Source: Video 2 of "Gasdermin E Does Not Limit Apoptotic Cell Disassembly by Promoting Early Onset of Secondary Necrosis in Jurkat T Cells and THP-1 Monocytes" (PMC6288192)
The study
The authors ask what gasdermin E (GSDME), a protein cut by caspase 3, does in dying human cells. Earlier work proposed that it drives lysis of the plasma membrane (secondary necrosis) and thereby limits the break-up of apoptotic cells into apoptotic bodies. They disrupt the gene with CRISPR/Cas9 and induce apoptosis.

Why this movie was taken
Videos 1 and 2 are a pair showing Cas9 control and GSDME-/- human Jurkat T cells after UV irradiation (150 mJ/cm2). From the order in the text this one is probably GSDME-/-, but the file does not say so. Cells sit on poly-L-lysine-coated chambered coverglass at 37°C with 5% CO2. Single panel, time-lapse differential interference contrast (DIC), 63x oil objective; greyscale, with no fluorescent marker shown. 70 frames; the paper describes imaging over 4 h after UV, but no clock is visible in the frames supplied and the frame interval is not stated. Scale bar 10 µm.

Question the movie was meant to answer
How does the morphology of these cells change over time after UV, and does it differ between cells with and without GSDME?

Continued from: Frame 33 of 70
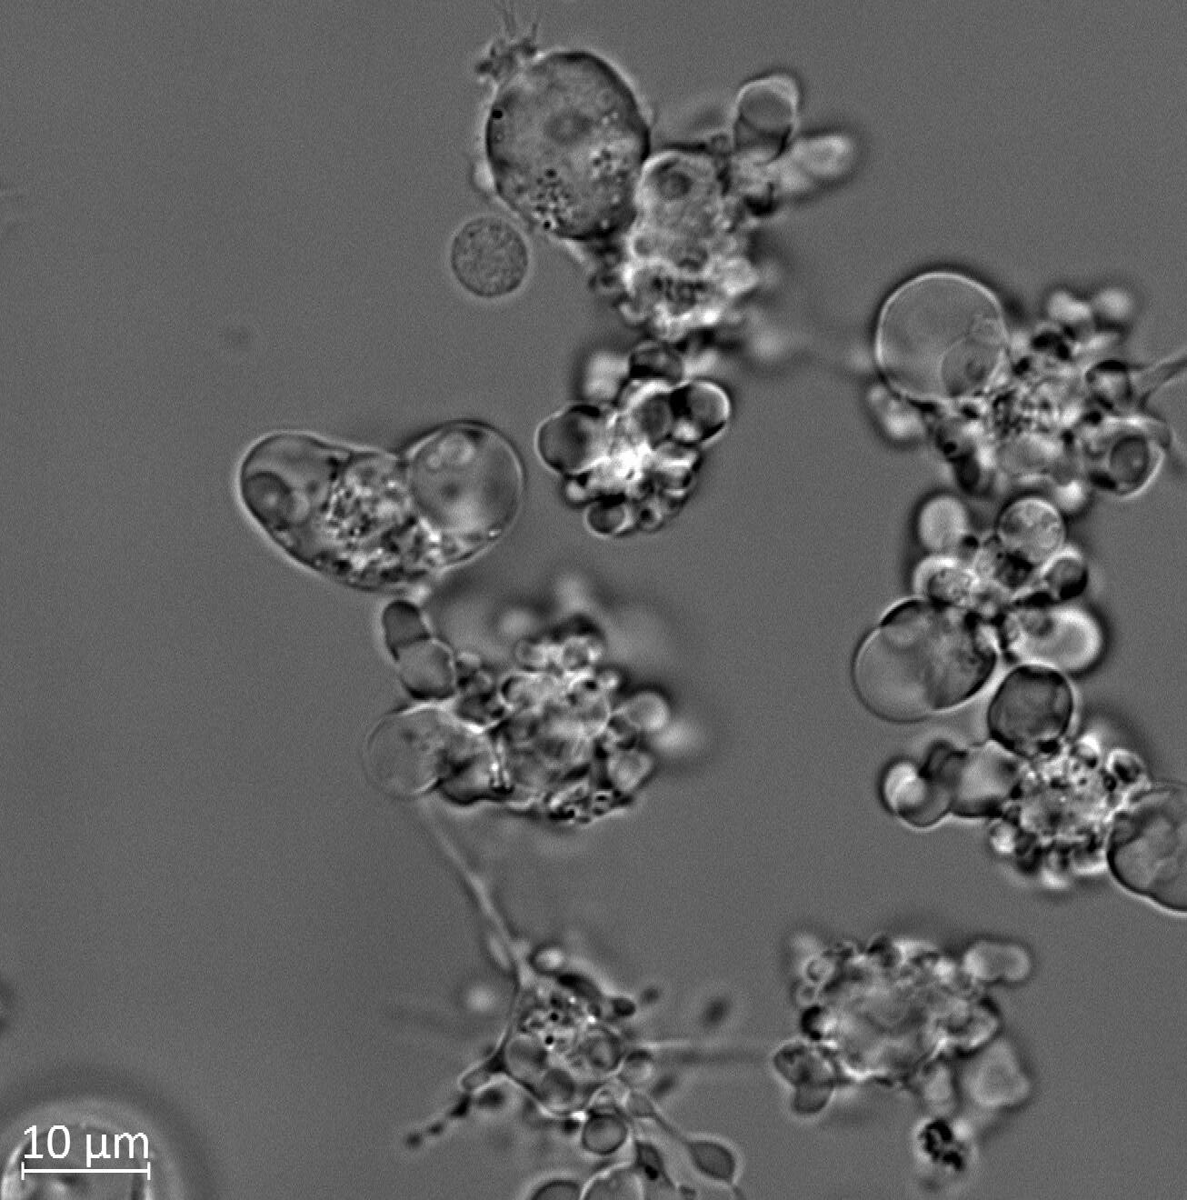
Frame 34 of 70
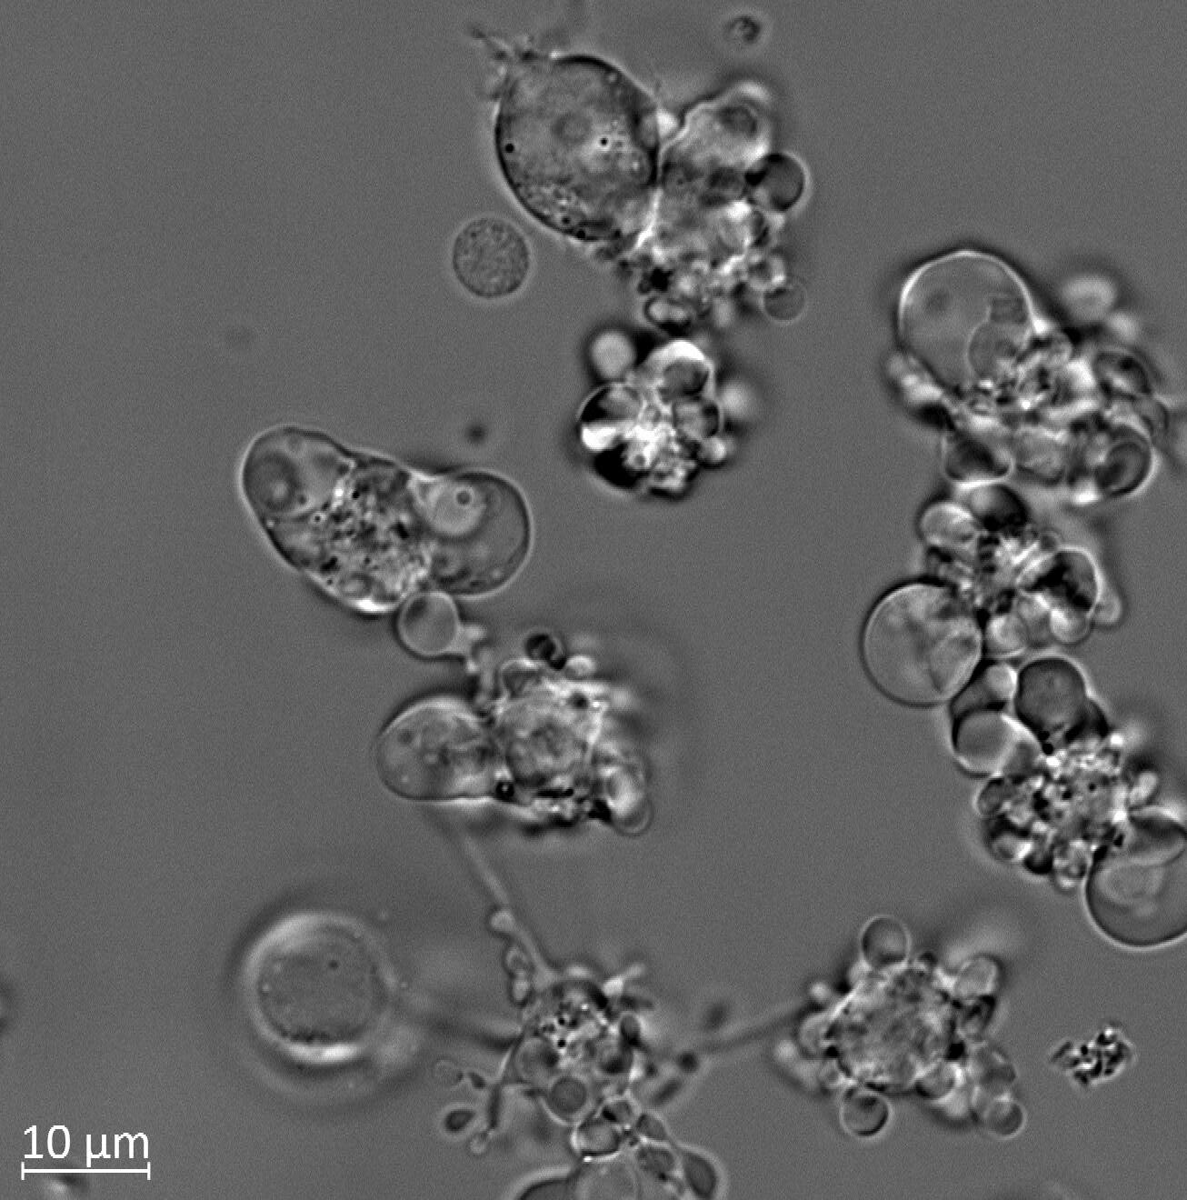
The pale bubbles on the dying Jurkat cells are still exchanging or rearranging contents, so local paling is not yet stable lysis. The lower central cell's bubble, almost as pale as the medium at frame 33, is now a smooth, denser lobe about 9 µm wide with granules inside, probably because cytoplasm flowed in from the body. The middle stacked cell's lobe is still mixed, about 9.5 µm wide, with pale fluid outside and a denser wedge and inclusions on the side facing the cell. Contents arriving through a hidden neck, or an overlapping lobe, both remain possible.

The left-hand cell keeps its smooth outer outline and 22 µm span while its granules look more spread out. This supports loss of contraction, but not further swelling. Its membrane, like the top stacked cell's stretched bubble, stays continuous.

The lowest cell's upper strand now carries small swellings, consistent with beading into fragments. A smooth, out-of-focus sphere has moved in beside that cell, probably from the field edge, and its state is unclear. The unblebbed upper cell retains spikes and a nucleolus.

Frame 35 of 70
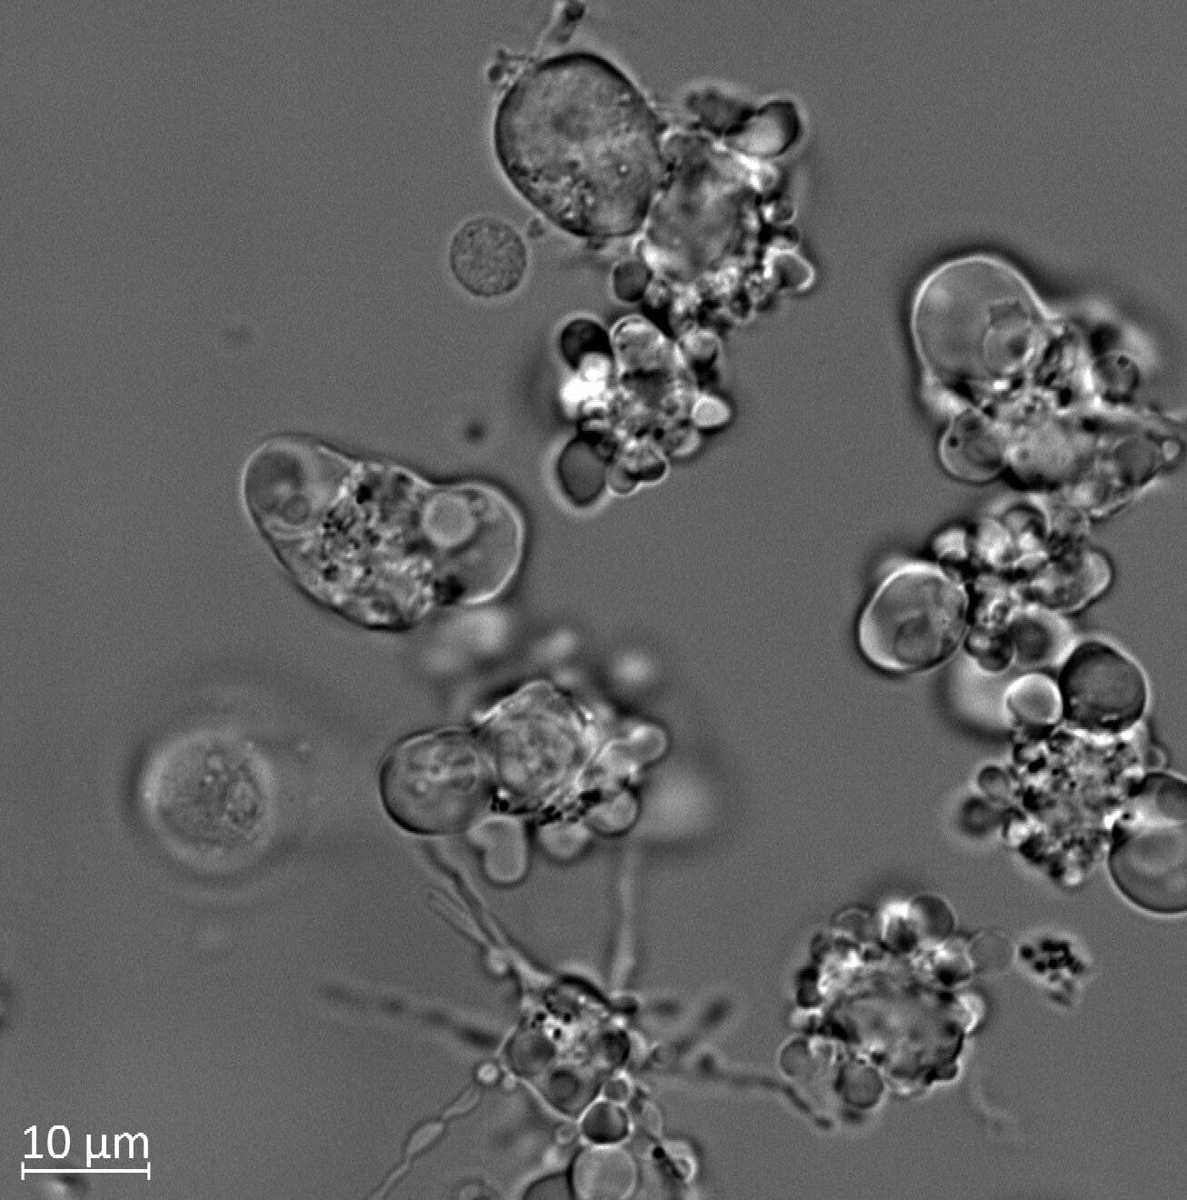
The lowest Jurkat cell is now the clearest case of fragmentation, with thin strands radiating in several directions from a core only about 9 µm wide. One, with spindle-shaped swellings, runs at least 14 µm and leaves the field; others extend toward the lower central cell. This resembles the beaded apoptopodia described in other apoptotic cells, where membrane strands space out and shed fragments, but separation is not visible here. A strand toward the lower right cell now passes below it at a new angle, so the tether I described earlier may have been only a loose or apparent contact.

The left-hand cell keeps its 22 µm span and continuous outline. The small sphere beneath it is no longer in focus, so detachment is possible but unproven. The top stacked cell's bubble is intact, while part of its body has become tapered. The out-of-focus sphere has moved about 17 µm, so it is probably unattached.

The unblebbed upper cell has still not entered execution, and no whole cell has visibly lysed.

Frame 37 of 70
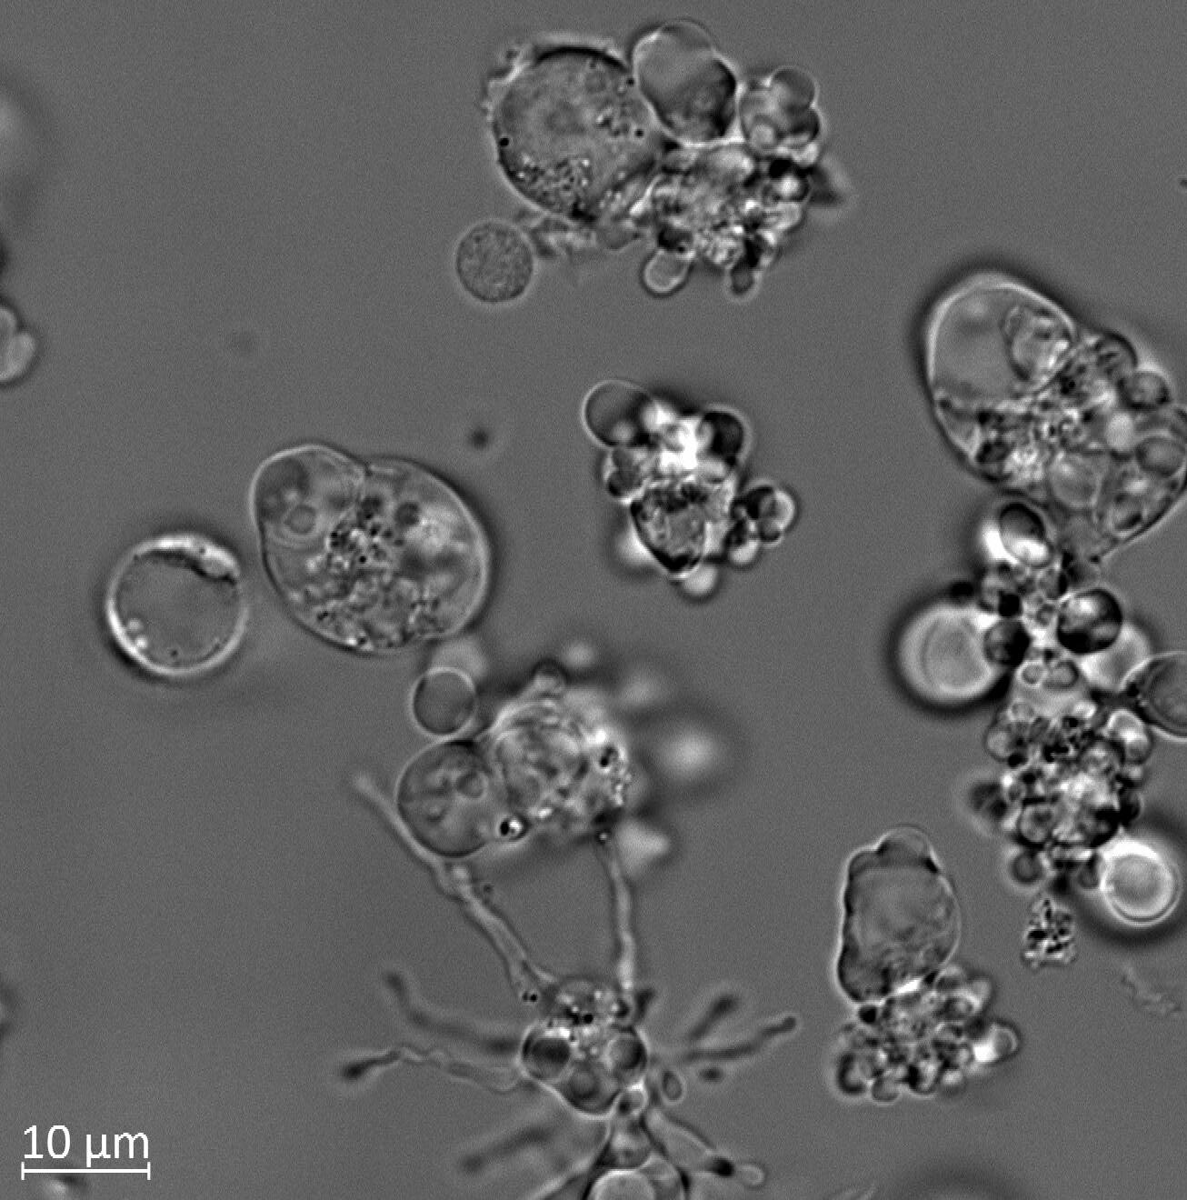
The left-hand Jurkat cell is moving out of the lobed state into a rounded one, supporting the step I suspected at frame 33. Its right bubble merges into the body by frame 36, and the cell shortens from 22 to about 20 µm while broadening, with granules spread through paler contents. Cortical tension has probably failed, with some water entry; rounding alone could explain much of it. The top stacked cell follows a similar course, its bubble and lower lobes coming under one smoother outline. Both membranes still look continuous.

A younger death goes the other way: the lower right cell has separated into a smooth lobe of about 9 by 13 µm and a granular bleb cluster, while the right-hand cell of the upper pair inflates a bleb about 10 µm long. Its partner keeps only a short fringe, probably nearing execution.

The lowest cell's upper left strand has a free tip beside the lower central cell, so it was not the bridge I suggested, although a second strand now runs up to that cell's underside. The drifting sphere showed a granular mass at frame 36, so the pale ring seen now is probably the bubble of a floating dying cell whose body lies out of focus.

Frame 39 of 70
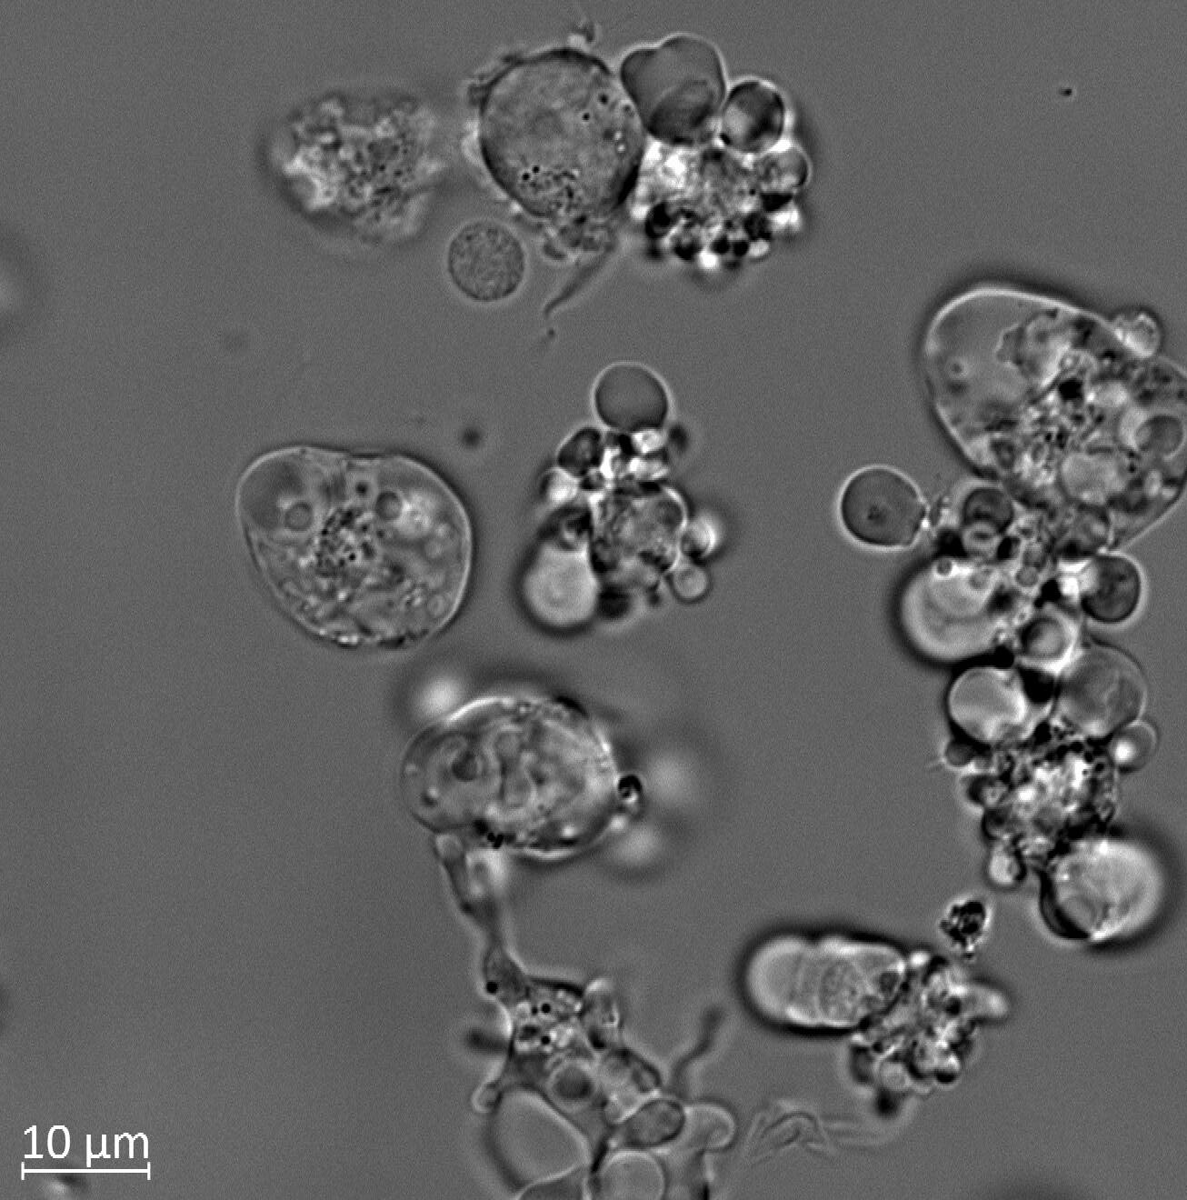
The lower central Jurkat cell becomes the third to leave the lobed state: its smooth lobe and granular core, still distinct at frame 38, now largely share one outline about 17 by 12 µm. The left-hand cell rounds further without enlarging, but its left lobe still bulges slightly and keeps a separate, smoother region inside, so its contents are not fully mixed. The top stacked cell's bubble now opens into its body. Cortical contraction has probably failed, letting blebs flow back together. Paler contents suggest some water entry, but rupture is not visible.

The lowest cell has lost most of its radiating strands within two frames and now bears broad, pale lobes; its upper strand has thickened into a tube that touches the lower central cell. Retraction and fluid entry fit better than the fragment shedding I expected, though some strands may be detached or out of focus. Younger stacked cells still inflate blebs.

The floating dying cell, bubble and granular mass together, has drifted up to the upper pair, confirming that it is unattached. The unblebbed upper cell regained short spikes at frame 38, weakening my reading of imminent execution.

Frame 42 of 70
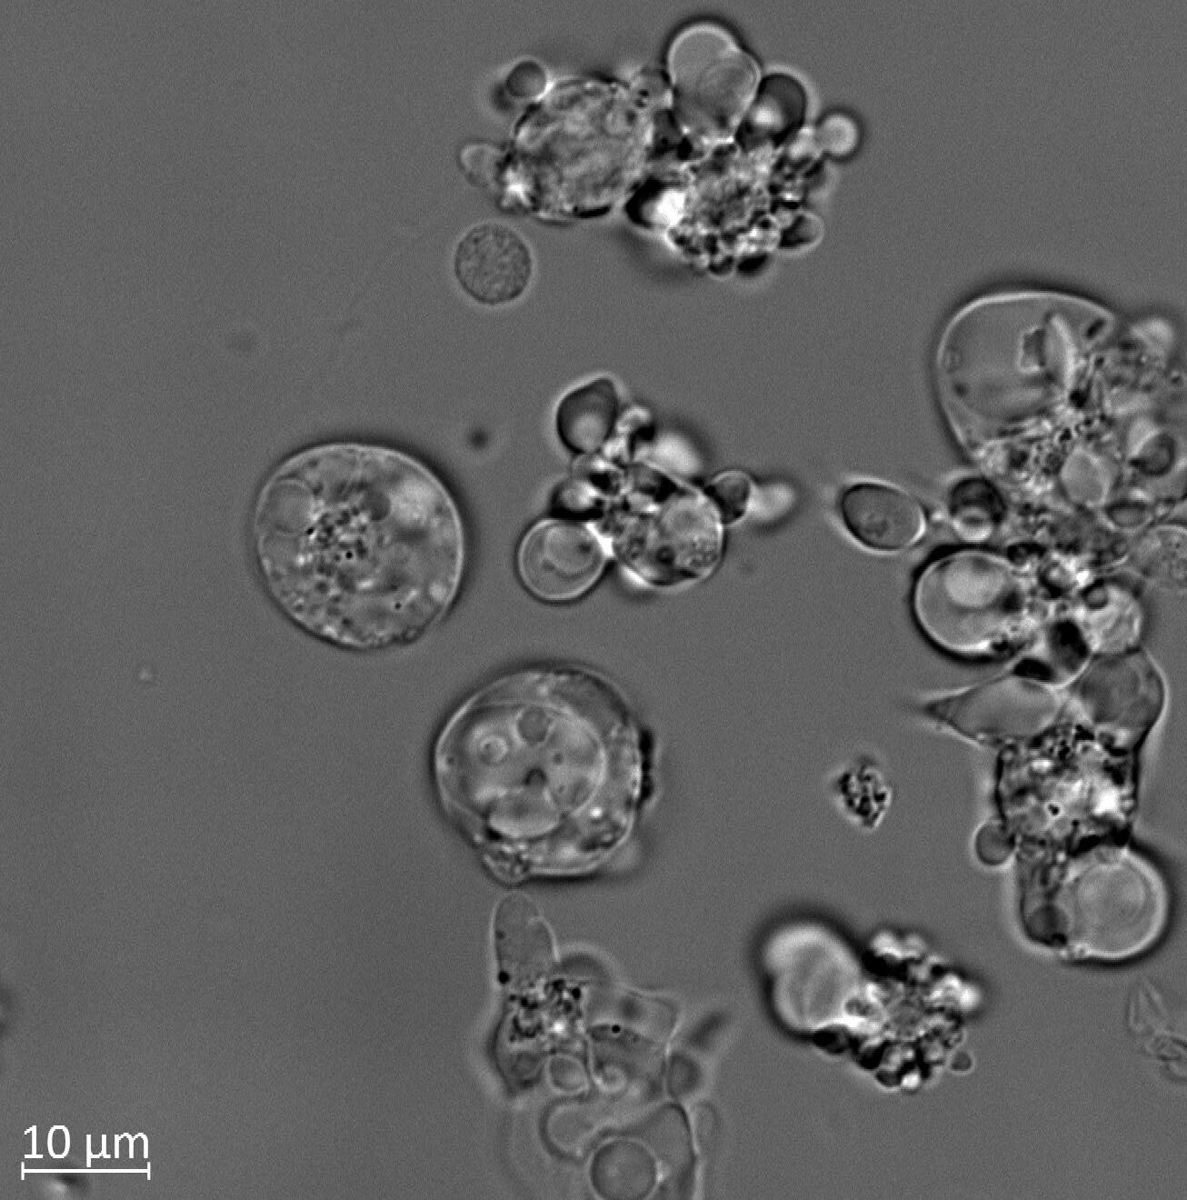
The last intact Jurkat cell, on the left of the upper pair, has now entered execution. It still carried a short fringe at frame 40, budded its first small blebs from a roughened, contracting edge at frame 41, and is now about 11 µm wide with rounded blebs. Its brief spike recovery was therefore only a short delay.

The lower central cell has swollen or rounded further: a side lobe stood out again at frame 40, merged back by frame 41, and the cell is now a nearly smooth sphere about 16 µm across. The large rounded compartment inside could be a vacuole, an overlapping bleb or a swollen nucleus. The left-hand cell has also become nearly spherical, with its former left lobe reduced to a round inclusion, so both have probably lost cortical tension and taken up some water.

The lowest cell's upper strand has shortened into a pale, blunt lobe and let go of the lower central cell, supporting retraction. Several lobes are almost medium-pale inside thin outlines, suggesting leakage. The lower stacked cell, still lobed, draws one bleb into a point. Without visible bursting, GSDME status remains unresolved.

